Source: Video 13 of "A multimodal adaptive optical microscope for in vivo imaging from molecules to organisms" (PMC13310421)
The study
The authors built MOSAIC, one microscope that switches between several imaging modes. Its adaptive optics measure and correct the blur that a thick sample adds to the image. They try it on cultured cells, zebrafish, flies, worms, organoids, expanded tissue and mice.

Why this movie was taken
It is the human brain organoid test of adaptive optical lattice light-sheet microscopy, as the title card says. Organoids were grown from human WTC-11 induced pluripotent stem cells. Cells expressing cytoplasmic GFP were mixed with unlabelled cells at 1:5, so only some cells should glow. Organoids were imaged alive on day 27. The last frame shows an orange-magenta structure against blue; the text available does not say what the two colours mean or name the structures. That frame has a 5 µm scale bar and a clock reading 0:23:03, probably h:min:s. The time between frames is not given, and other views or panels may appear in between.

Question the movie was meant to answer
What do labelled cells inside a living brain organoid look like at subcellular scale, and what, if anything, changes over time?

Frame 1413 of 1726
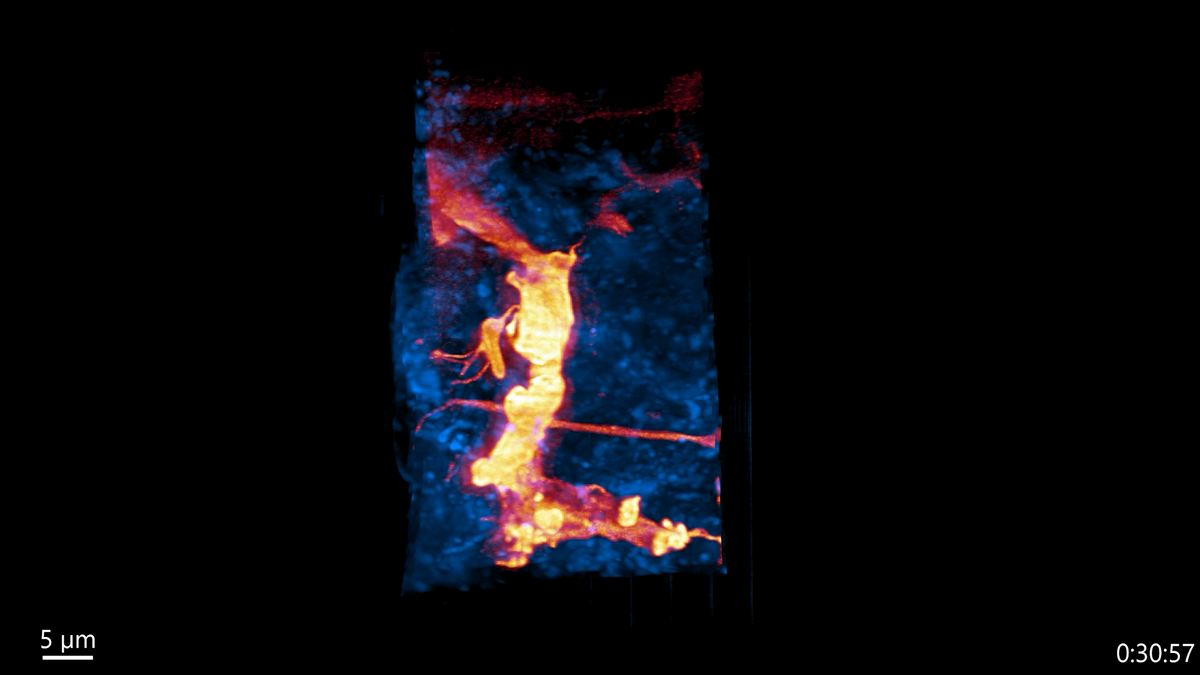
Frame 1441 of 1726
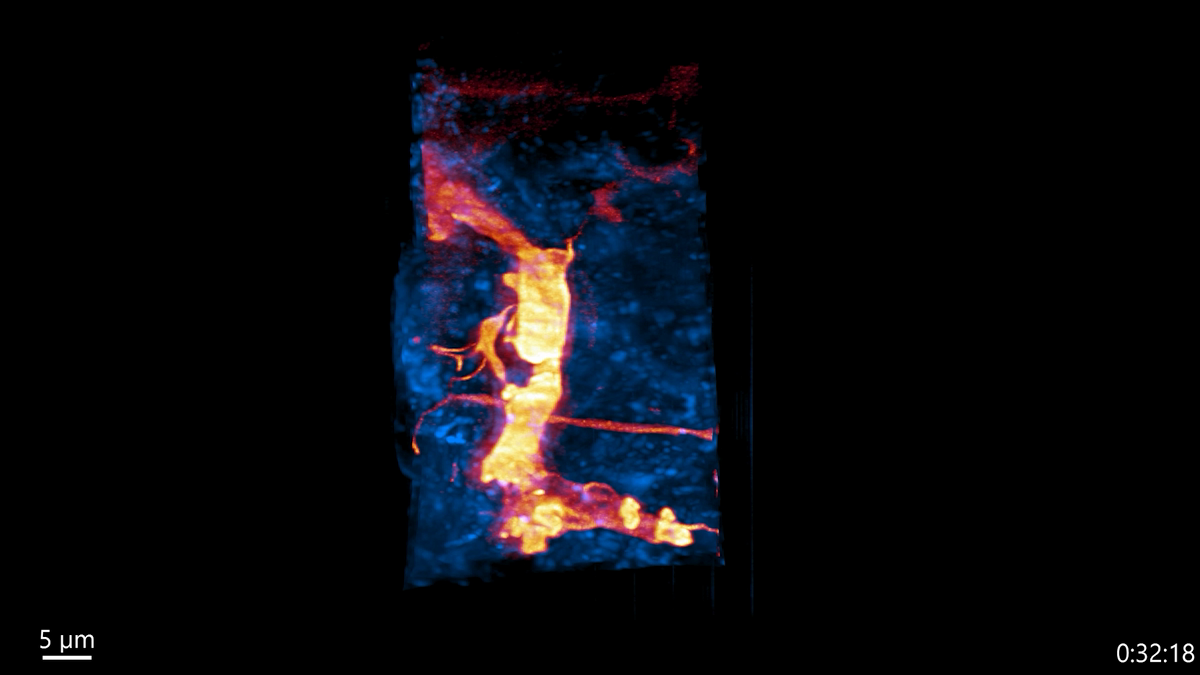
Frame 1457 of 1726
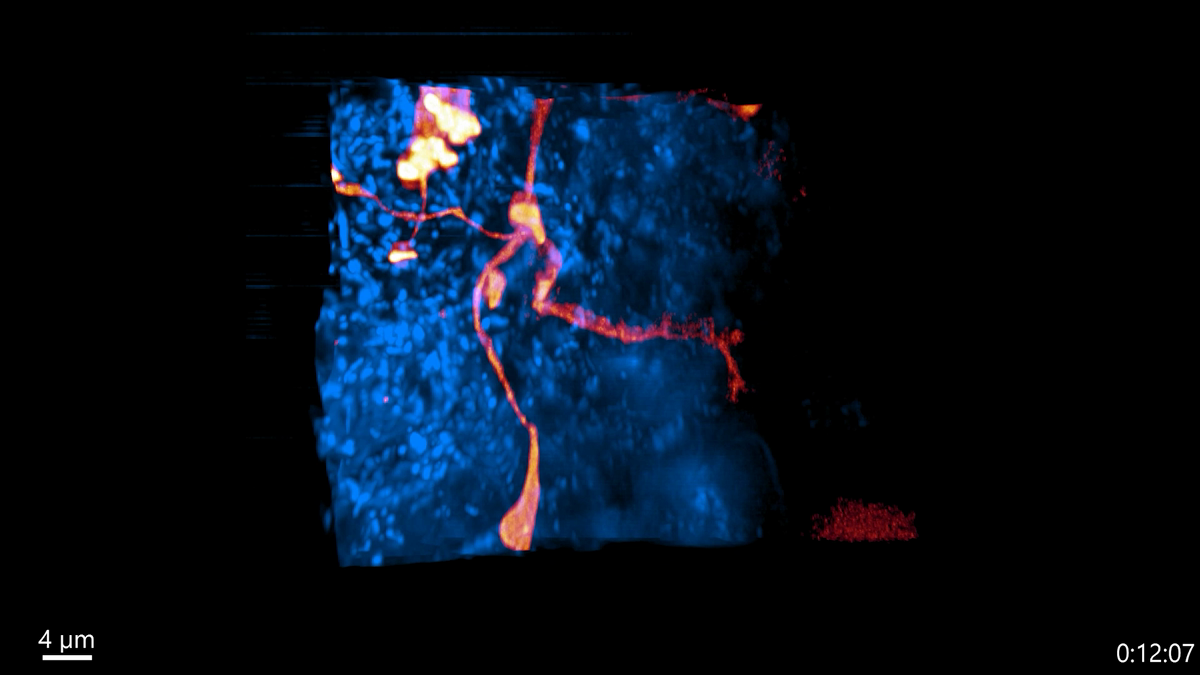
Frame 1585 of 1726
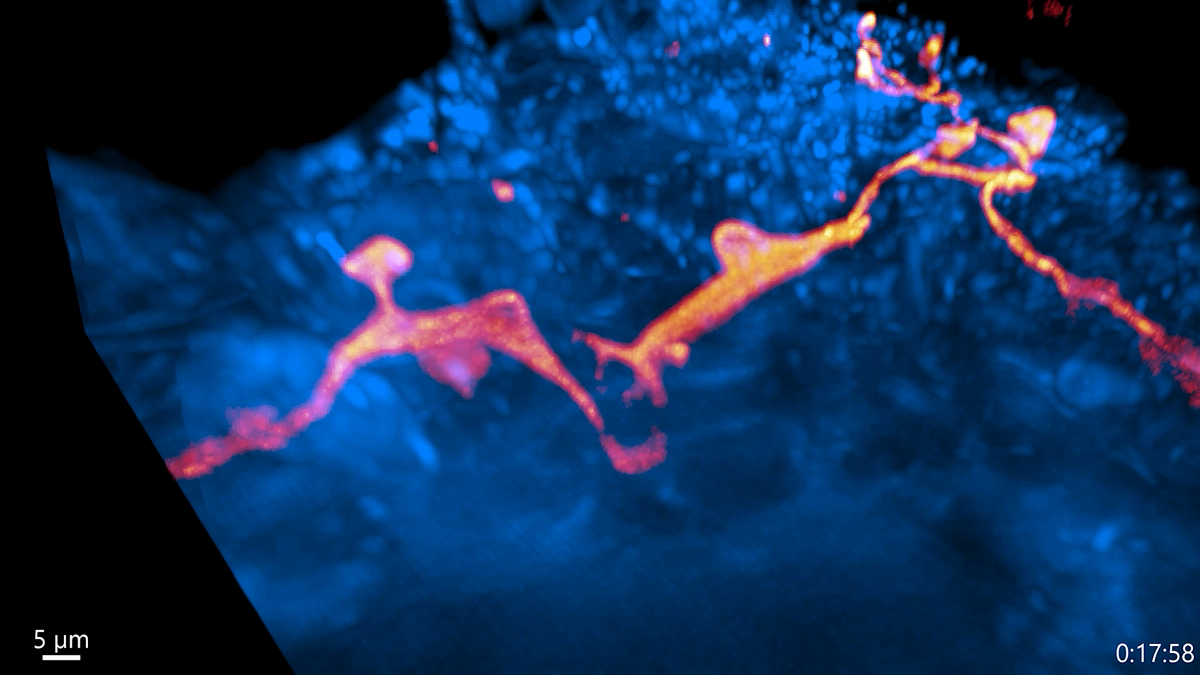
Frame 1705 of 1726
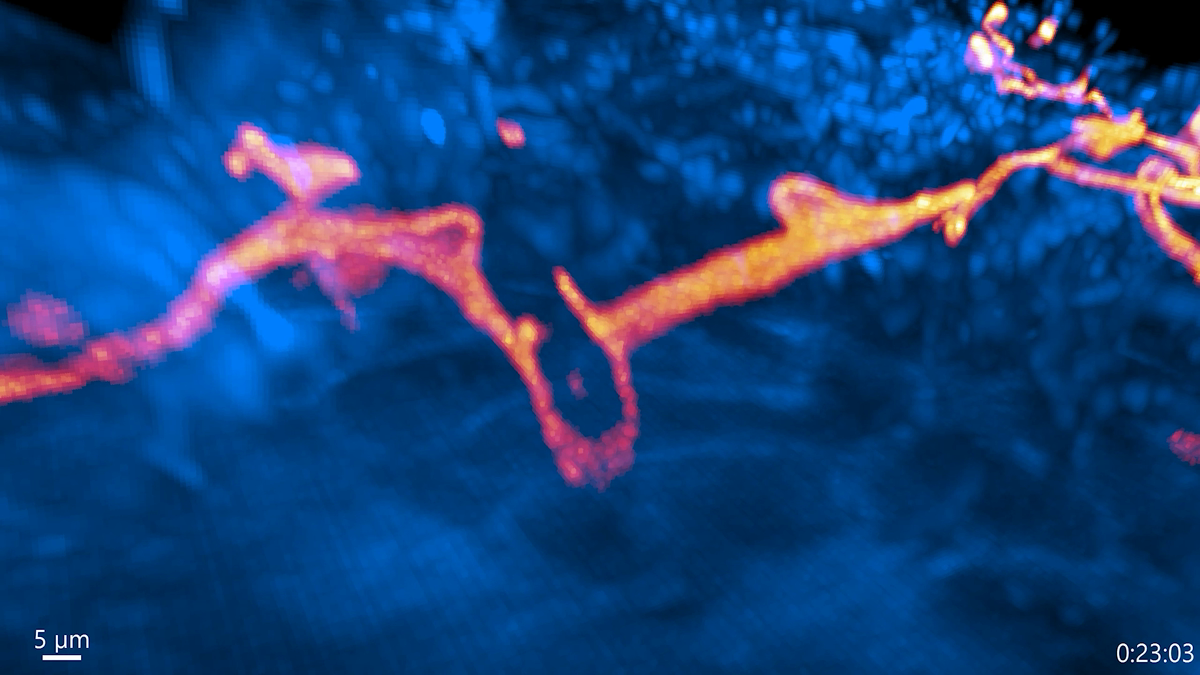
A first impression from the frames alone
A thin GFP link repeatedly forms and breaks before a U-shaped bridge is present. The notes record a strand at about 12 min that is gone within a minute, a beaded link at 0:19:10, a break by 0:19:51, a continuous U at 0:21:17, a slit from 0:22:21 and a whole U at 0:23:03. The contact sheets show the branch and foot apart at 0:17:58 and joined at 0:21:17 and 0:23:03. Repeated linking at one site suggests weakly adhering protrusions, a membrane nanotube, or two parts of one cell whose thin neck drains and refills with cytoplasm. Free GFP cannot separate these, and the rotating view could create overlap.

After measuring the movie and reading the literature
Brain organoid cell reaches and holds its neighbour
In one pair of glowing cells in a living human brain organoid, a fine strand joins the two at about 12 minutes and is lost, nearly joins again at 19 minutes, and is present as a U-shaped link in the last four volumes of the close-up from about 21 minutes, though faint threads below the display limit cannot be ruled out.

What cannot be tested comes first. The movie is a rendering of one pair of cells, with one cytoplasmic label and low signal cut off. Whether a thread persists when it is not drawn, and whether the cells share cytoplasm, needs raw volumes and a membrane or photoactivation test.

Two GFP cells lie end to end in the organoid's central region. One is spindle-shaped with a forked tip; the other sends out a process with a dim foot. New data arrive about every 39 s although the clock runs on. Measured as the brightness at which the two stay joined, a link is present in 2 of 22 kept frames between 9:08 and 18:25, both at about 12 min and probably one volume, and in 4 of 8 later volumes, the last four. At 19:10 there is a near-contact, and in the next two volumes the gap is 22 and then about 32 pixels, empty even at the lowest threshold. So the link forms twice and is seen to break once. The reported 'slit' is a thinning.

Camera motion and overall brightness do not explain this: the state changes only when a new volume loads, and nearby cell parts keep their brightness. A fixed-camera overview of the same data also goes from faint to none to mostly present, in 12 of 16 volumes from 21:50 to 31:42.

Several measurements speak against a clean story. In some unlinked frames dim specks leave only 2-5 pixels of gap at the lowest threshold. The loop is undetectable in 4 of 16 late overview volumes. If the two clips are matched by the branch touch, they disagree at the first linked volume. The rough reconstruction includes depth between the tips. A thin process that fills and drains across the display floor therefore remains a serious rival (about 28%).

A second contact was missed by the first reader. In one event a bulb on the spindle cell's upper branch is joined to both cells, then only to the neighbour, and then shrinks. Hand-over and a stub grown by the neighbour look the same in one colour.

The best reading is probing protrusions that meet and then hold (about 55%). Holding by adhesion is inferred. A nanotube cannot be claimed. Transient filopodial contacts between cultured neurons are known; what is left is one example in a 3D human organoid at finer time steps. Supplementary Fig. 18c, the figure of this experiment, shows a different projection and no contact.

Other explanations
(1) A thin process present throughout that rises and falls across the display floor (~28%). For: beaded strand, speckled foot, 2-5 px gaps at the lowest threshold, flicker in 4 of 16 later overview volumes. Against: branch length changes; gaps of 22-34 px with no signal at R>=15 at 19:51-21:01.
(2) Open nanotube or cytoplasmic bridge, including between sister cells (~8%). For: unbroken GFP from cell to cell in 4 volumes. Against: nothing tests continuity; no brightness shift between the cells, which would be hard to see anyway.
(3) Overlap in projection as the main cause (~9%). For: depth offset exists; the final camera is still in the last two volumes, so they carry no parallax. Against: link stable during camera motion inside earlier volumes, and visible in the overview. The angle between overview and close-up was not measured, and both use the same data.
(4) Drift of the sample into the imaged volume: the neighbour comes into view over the first 10-15 min and may explain the early dim foot; it would need back-and-forth drift to give link, loss and link.

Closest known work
Nearest opened paper: PMC3788765, EGFP time-lapse of cultured rat hippocampal neurons, in which dendritic filopodia protrude repeatedly and make transient filopodia-filopodia contacts, most lasting at least 1 h before detaching. Same: repeated probing and transient contact between labelled processes. Different: flat rat culture, imaged every 30 min. Left as new here: one example in a 3D human organoid at ~39 s, including one contact that may last a single volume; the bulb event. PMC6997949 (opened): review of nanotubes, cytonemes and intercellular bridges; no nanotube-specific markers, hard to tell from similar structures; cites bulbous-ended extensions in mouse neural tube closure. Abstract only: PMC11365985 (nanotubes between human fetal neural stem cells), PMC11658684 (WNT7A on dynamic dendritic filopodia of human cortical neurons). Six searches found no organoid paper with this sequence; that is a limited search.

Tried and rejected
Camera motion creating the link: not supported. Global brightness change between volumes: not supported. Duplicate frames as time points: corrected to 8 slow volumes and 16 late overview volumes. The 'slit' as a break: not accepted, still joined at red 65. 3D landmark reconstruction: too rough to rely on (foot error 26 px in one view). Lengths from the scale bar: abandoned. First overview path search mixed branch contact with the loop; redone with that gap blocked. One value of 90 for bulb-neighbour contact at 1654 probably comes from where the foot was cut off in the mask, as 1660 and 1666 of the same volume give 0.

